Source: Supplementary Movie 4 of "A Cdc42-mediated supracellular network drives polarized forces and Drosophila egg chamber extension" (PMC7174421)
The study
The authors use live imaging, genetics, light-controlled proteins and laser cutting to examine the actin and myosin fibres at the basal side of the follicle cells, the epithelium that surrounds the germline in the fly ovary, and test what the small GTPase Cdc42 does there.

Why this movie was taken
It belongs to the optogenetic experiments. A follicle cell of a dissected, living egg chamber (late stage 9 to stage 10A) expresses PA-Cdc42DN, a dominant-negative Cdc42 designed to be switched on by blue light. The grey signal is MyoII-GFP, which labels non-muscle myosin II; the mCherry tag on PA-Cdc42DN is not shown separately. Single panel, confocal, focused about 1 µm beneath the basal surface. Blue light (458 nm) was applied over the whole field of view in repeated cycles; the exact start of illumination in the movie is not stated. The printed clock runs from 00'00" to 35'30" over 72 frames, so about 30 s per frame. Scale bar 5 µm.

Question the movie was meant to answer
Does switching on PA-Cdc42DN with light affect the amount or arrangement of basal myosin II, and if so, how and when?

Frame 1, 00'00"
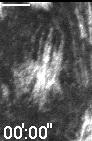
Each follicle cell braces its basal surface with parallel actin bundles carrying non-muscle myosin II, anchored through integrin adhesions to the basement membrane. In other work on stage 9-10 egg chambers, these bundles lie across the anterior-posterior axis. Their myosin rises and falls over several minutes under Rho1 and Rho kinase control, and the resulting tension squeezes the chamber like a corset, so that it lengthens as the germline grows. Cdc42 is best known for polarity and actin assembly; its role in this basal network is the open question. Light-activated dominant-negative Cdc42 probably works by tying up the exchange factors that activate the endogenous protein, so a response would show what active Cdc42 normally does for basal myosin.

At time zero the central cell already holds abundant basal myosin. MyoII-GFP is concentrated in thick, roughly parallel bundles at mid-cell, which thin into separate fibres toward one end, while a more diffuse, speckled meshwork flanks them. Much of the remaining basal area is nearly empty, and neighbouring cells carry different amounts, as expected if they pulse out of step. One frame cannot reveal whether this myosin is rising or falling, or whether the light has begun to act, so this is only a provisional baseline.

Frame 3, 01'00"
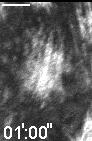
The central cell is redistributing its basal myosin while gaining a little overall, by roughly a fifth above the dark background. MyoII-GFP strengthens modestly in the thick mid-cell bundles and fills in beside the thin fibres at one end, beginning by 00'30" and clearer at 01'00". A small flap of meshwork also appears on the side away from the large flank. Over the same minute myosin recedes from the outer edge of the flanking meshwork, where about half is lost, and slightly from the opposite end of the bundles. The myosin patch therefore becomes more continuous around the bundles, and individual fibres are harder to separate, although a slight focus change could add to that blurring.

Gain and loss within 30-60 s fit local assembly and disassembly of myosin filaments, probably following shifting Rho kinase activity, though contraction could also be drawing the meshwork inward. The net gain suggests that the cell is near the top of a loading phase. A lateral neighbour strengthens its fibres, while weak fibres beside the central cell fade. That resembles ordinary unsynchronised pulsing, so nothing yet can be assigned to Cdc42 inhibition.

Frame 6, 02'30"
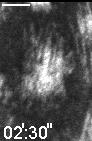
The central cell is now losing basal myosin from the edges of its network while the core holds. MyoII-GFP in the mid-cell bundle and the small side flap is strongest at about 01'30". From then to 02'30", the thin-fibre end, the small fibre tip at the opposite end and the nearby part of the flanking meshwork all weaken steadily, and gaps reopen between fibres. The flank loses about half its signal between 01'00" and 02'30", so the filling-in seen at 01'00" was short-lived. The thick mid-cell bundle persists almost undiminished, and myosin stays dense toward the end away from the thin fibres, where the adjacent flank now looks more fibrous.

Myosin filaments probably disassemble first where they are sparse, while densely packed ones on the thick bundles turn over more slowly; inward contraction could contribute. The neighbours diverge: one dims strongly, while others gain myosin or show clearer long fibres. This argues against bleaching or a uniform focus change as the whole explanation. The central cell's loss could be the falling phase of a normal pulse or an early effect of Cdc42 inhibition; recovery over the following minutes would favour a pulse.

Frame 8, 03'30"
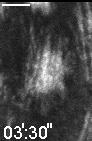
The central cell's loss of basal myosin begins to reach its core. MyoII-GFP in the thick mid-cell bundle, which held at 02'30", falls by about a tenth through 03'00" and 03'30", and the small meshwork flap beside it weakens and loses its outline. The opposite flank loses its dense patch by 03'00", yet long thin fibres stand out there by 03'30", one running far toward the thin-fibre end. Myosin filaments are therefore probably leaving faster than they are replaced, while some remain, or are newly loaded, on actin bundles that persist beneath. The patch narrows little overall, so disassembly explains this better than inward contraction.

A lateral neighbour sheds its dense myosin faster than the central cell does and keeps long fibres, whereas the neighbour beyond the thin-fibre end stays myosin-rich and its patch spreads slightly. Bleaching or focus may add to the dimming but cannot readily explain that difference. A falling pulse and early Cdc42 inhibition both remain possible.

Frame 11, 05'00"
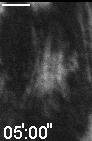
The central cell keeps unloading myosin from its basal bundles, and the loss is now general. MyoII-GFP in the main mid-cell bundle declines by about a fifth between 03'30" and 04'30", and the flank beside it falls faster. The core becomes two weaker strands, the second almost as strong as the first, with paler myosin between them. The cell's bundles keep their position and length, so filaments are probably leaving a scaffold that is still anchored.

The steeper drop at 05'00" cannot be credited to this cell: the neighbours and the dark background lose signal in the same half-minute and detail softens, as a brief focus or brightness dip would do. Against that trend, the small meshwork flap beside the core recovers from 04'30" and extends outward, so its earlier weakening was transient. A neighbour beyond the end opposite the thin fibres also shows a dense patch from 04'30" at its visible edge. Myosin can therefore still assemble locally, and the decline still fits either a falling pulse or early Cdc42 inhibition.

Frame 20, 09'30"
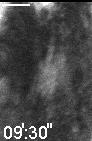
The central cell goes on losing basal myosin slowly while its neighbours beyond the thin-fibre end load theirs. The whole field brightens again at 05'30", so the deepest part of the 05'00" dip was not a real loss; the core is by then slightly weaker than at 04'30". At 06'00"-06'30" MyoII-GFP still decorates a dense core, and several fibres reach farther toward the myosin-rich end neighbour, while the small side flap fades, so its recovery was brief. From 07'00" the second strand and outer fibres fade, and by 08'00" the densest myosin occupies the opposite part of the core. That remnant holds to about 08'30", then weakens into a diffuse patch with a short strand by 09'30".

Filaments are probably still leaving faster than they are replaced. The loss of fibrous detail accompanies rising haze, so it does not show that the bundles have lost alignment. Over 07'00"-09'00" the end neighbour brightens strongly and the corner neighbour beside it begins to fill, too large a rise to be haze alone. Their loading argues against bleaching or a dying tissue, but the lateral neighbour loses its long fibres as the central cell declines, so the response is not limited to one cell. No strong rebound has followed, which modestly favours Cdc42 inhibition, but a slow pulse remains possible.

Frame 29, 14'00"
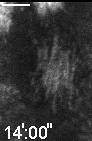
The central cell holds its myosin at a low level while spreading it over more of its parallel fibres. Through 10'00"-12'00", MyoII-GFP stays in a weak core and one long strand pointing toward the persistently myosin-rich neighbour, and the flank beside the core is faint. From 12'30" that flank regains a little signal; by 14'00" the core has lost its compact outline, and several thin fibres run side by side, some newly distinct on the opposite flank. Aligned bundles therefore survive with little myosin.

Modest reloading, probably through residual Rho kinase activity, could reveal these fibres, but overall signal barely rises and the darker background suggests that sharper focus contributes. The end neighbour stays loaded and the corner neighbour beside it gains more, while a distant cell at the opposite end brightens around 10'00"-11'00", then fades, so pulsing continues nearby. Without a strong rebound in the central cell, Cdc42 inhibition remains modestly favoured, although neighbours' PA-Cdc42DN expression is not shown.

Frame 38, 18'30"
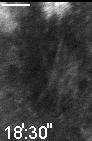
The central cell loses the small myosin gain seen at 14'00" and shows no rebuilding of its thick bundles. By 15'00" the side fibres that had just reappeared are mostly gone. MyoII-GFP then sits in a weak, mottled mid-cell patch, which holds through 16'00" and thins into faint streaks by 18'00". The long strand toward the myosin-rich neighbour persists throughout, and a thin oblique fibre remains at the other end, so some anchored bundles probably survive with little myosin.

After about 15'30" the whole field grows hazier and loses fine detail, as it would if the focus were sliding away from the basal surface. Much of the fading up to 18'30" could therefore be optical, and the cell's true myosin level here is uncertain. The two myosin-rich neighbours stay strongly loaded, and both show more of their patches, although tissue drift and haze may contribute; bleaching alone therefore cannot explain the contrast. In other work these pulses last roughly 7 minutes (PMC5865161), so the long period without strong recovery makes a single ordinary falling pulse less likely. It fits Cdc42 inhibition limiting myosin reloading, perhaps through weaker Rho kinase signalling or actin support, but neither is measured here.

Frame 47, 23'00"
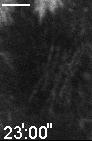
The central cell still carries a basal myosin network, then loses it, ending with only faint fibres. At 19'00"-19'30" the network looks hazy and weak; at 20'00" MyoII-GFP fills a mid-cell meshwork with fibres fanning from its ends. The background darkens, detail sharpens and the field shifts within the same half-minute, so refocusing probably accounts for most of this apparent gain: the meshwork is about as strong as the network at 14'30"-15'00". A small reloading pulse hidden by the haze remains possible.

The following loss is more convincing because fibres stay sharp and the network falls by more than half in three minutes. From 21'00" to 22'00" myosin thins mainly from the meshwork between bundles, exposing long, separate fibres, including the oblique one; by 23'00" these fade too. Loosely organised filaments probably disassemble before those on anchored actin bundles. Of the myosin-rich neighbours, the end one dims only slightly and the corner one by about a third, and both stay loaded, so bleaching or focus cannot readily explain the whole drop. The cell may therefore still hold or reload some myosin without sustaining it, consistent with Cdc42 inhibition, though a weak natural pulse remains possible.

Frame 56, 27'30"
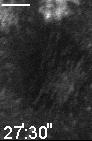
The central cell makes a weak, local attempt to reload basal myosin, but it does not rebuild its thick bundles. At 24'00"-24'30" several faint parallel fibres remain or stand out slightly better, a change small enough to be focus. After 25'00" the cell changes pattern: fibres toward the myosin-rich neighbour fade, while a diffuse MyoII-GFP patch forms on one flank, nearer the opposite end. It is visible by 26'00", densest near 27'00" and weaker by 27'30". The oblique fibre beside it persists.

The background gets hazier too, but much of the same cell stays dark, so focus alone is unlikely to create the patch. Residual Rho kinase activity may still drive small assembly pulses, with too little myosin or actin support to load the bundles strongly. That fits Cdc42 inhibition dampening pulses rather than abolishing them.

Both myosin-rich neighbours gain signal over the same minutes. The end neighbour brightens by about half between 25'30" and 27'00", and its tapered fibre tip gives way to a rounder patch of compact clumps, probably a loading or contraction phase with some contribution from focus. It loads heavily while the central cell manages only a faint patch.

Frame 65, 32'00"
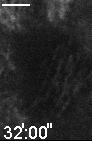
The central cell fails to build on its last reloading attempt, and its basal myosin returns to sparse fibres. The diffuse flank patch thins by 28'00" and resolves into several separate parallel fibres by 29'00"-30'00". These nearly fade by 31'00", and a few are faintly distinct again at 32'00". Loosely organised filaments probably disassemble while a little myosin stays on anchored actin bundles; changing focus may explain some of the fading and return. More than 25 minutes without rebuilding the thick bundles strengthens the case for sustained Cdc42 inhibition over one falling pulse.

The long-loaded neighbour now unloads too. Its dense patch holds to 29'00", narrows and dims by 30'00", and leaves two weaker strands by 32'00". The corner neighbour keeps its speckled myosin, so a uniform dimming is not enough. This could be a natural falling pulse or, if that cell also expresses PA-Cdc42DN, a delayed response; it can no longer serve as a steadily loaded reference.

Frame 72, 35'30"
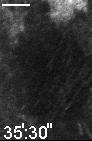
The central cell stays unloaded while two of its neighbours reload, the clearest contrast so far. Its basal surface keeps only faint parallel fibres, which vary between frames without any bundle being rebuilt. The corner neighbour gains dense myosin from 32'30", stays high to 34'00", then declines. The long-loaded neighbour is still weak at 33'00", but by 34'00" carries a broad, dense patch that persists to the end, with a second patch beside it. Its unloading at 32'00" was therefore probably a natural falling pulse, rather than the delayed lasting response I raised.

These rebounds under whole-field light argue against bleaching, phototoxicity or a dying tissue as the main cause. Over the movie, the central cell lost well over half of its basal myosin within about 10 minutes and managed only weak reloading. The remaining fibres stay roughly parallel to one another but lie about 10-15° more oblique than the first bundles, so some reorientation or exposure of different fibres is possible. This suggests that active Cdc42 sustains myosin loading, perhaps through Rho kinase or actin support. Neighbours' PA-Cdc42DN expression and a light-only control are not shown here, so this single cell cannot prove it.

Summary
Follicle cells tension their basal surface by loading myosin II onto parallel actin bundles anchored to the basement membrane. In other work, Rho1 and Rho kinase drive this loading in pulses of about 7 minutes (PMC5865161). At 00'00" the central cell carried thick, myosin-rich bundles and a flanking meshwork. It gained a little myosin by 01'00", then lost it from the sparse edges by 02'30" and increasingly from the core after 03'00"; well over half was gone by about 10 minutes. A sharper fall at 05'00" was mostly a field-wide dip. Parallel fibres were still visible at 14'00", so some anchored bundles probably outlasted most of the myosin. A network about as strong as at 14'30"-15'00" was visible again after refocusing at 20'00", so the fading before it is uncertain; it was lost by 23'00". A weak flank patch came and went at 26'00"-27'30", but thick bundles never returned. By 35'30" only faint fibres remained. Two neighbours, at one end and its corner, loaded strongly around 07'00"-10'00" and stayed loaded for much of the movie; the end one rose again to 28'30", unloaded by 32'00" and reloaded by 34'00". The central cell probably kept some ability to assemble myosin but could not sustain it.

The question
Partly. Under the light protocol, basal myosin in the central cell falls strongly within about 10 minutes and stays low to 35'30", longer than a normal pulse (compare 00'00", 03'30", 14'00", 23'00" and 35'30"). Dense bundles become sparse fibres that remain roughly parallel, so amount changes more than alignment. Neighbours that load at 07'00"-10'00" and 34'00"-35'30" argue against bleaching or tissue death. The study's companion movies support the reading: a wild-type cell refills about every 5 minutes, and a cell with the C450M version, expected not to respond to light, fluctuates but still carries dense basal myosin at 26'00"-30'30". This supports active Cdc42 sustaining basal myosin. It does not show how: Rho kinase, actin and adhesion are unmeasured here, although mid-cell actin fibres also thin in the companion PA-Cdc42DN movie with an actin marker, so weaker actin support is one candidate. Illumination onset and neighbours' PA-Cdc42DN expression are also missing, one lateral neighbour loses its fibres without clearly rebuilding them, and each companion shows a single example cell.

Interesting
First, the loose meshwork empties before the thick bundles (flank halved from 01'00" to 02'30" while the core held; again at 21'00"-22'00"). Bundled myosin may turn over more slowly. I am moderately confident of the order, less of the cause; MyoII-GFP photobleaching recovery in both regions, with an actin label, would test it.

Second, the last faint fibres (from about 26'00", as at 28'00" and 34'00") lie about 10-15° more oblique than the original bundles; at 23'00" they did not. Losing tension may let fibres reorient, or different fibres may be exposed. Confidence is low because the angle fluctuates and tissue could rotate; measuring fibre angle against cell outlines, with actin and integrin markers, would help.

Third, an end neighbour reloads as a broad, speckled patch (34'00"-35'30") while the central cell stays empty. It might be responding to stretch from a relaxed cell, or simply pulsing. The timing is clear, the link a guess. Activating PA-Cdc42DN in single mosaic cells and comparing neighbours' pulses with light-only controls, plus laser cuts to measure tension, would distinguish these.

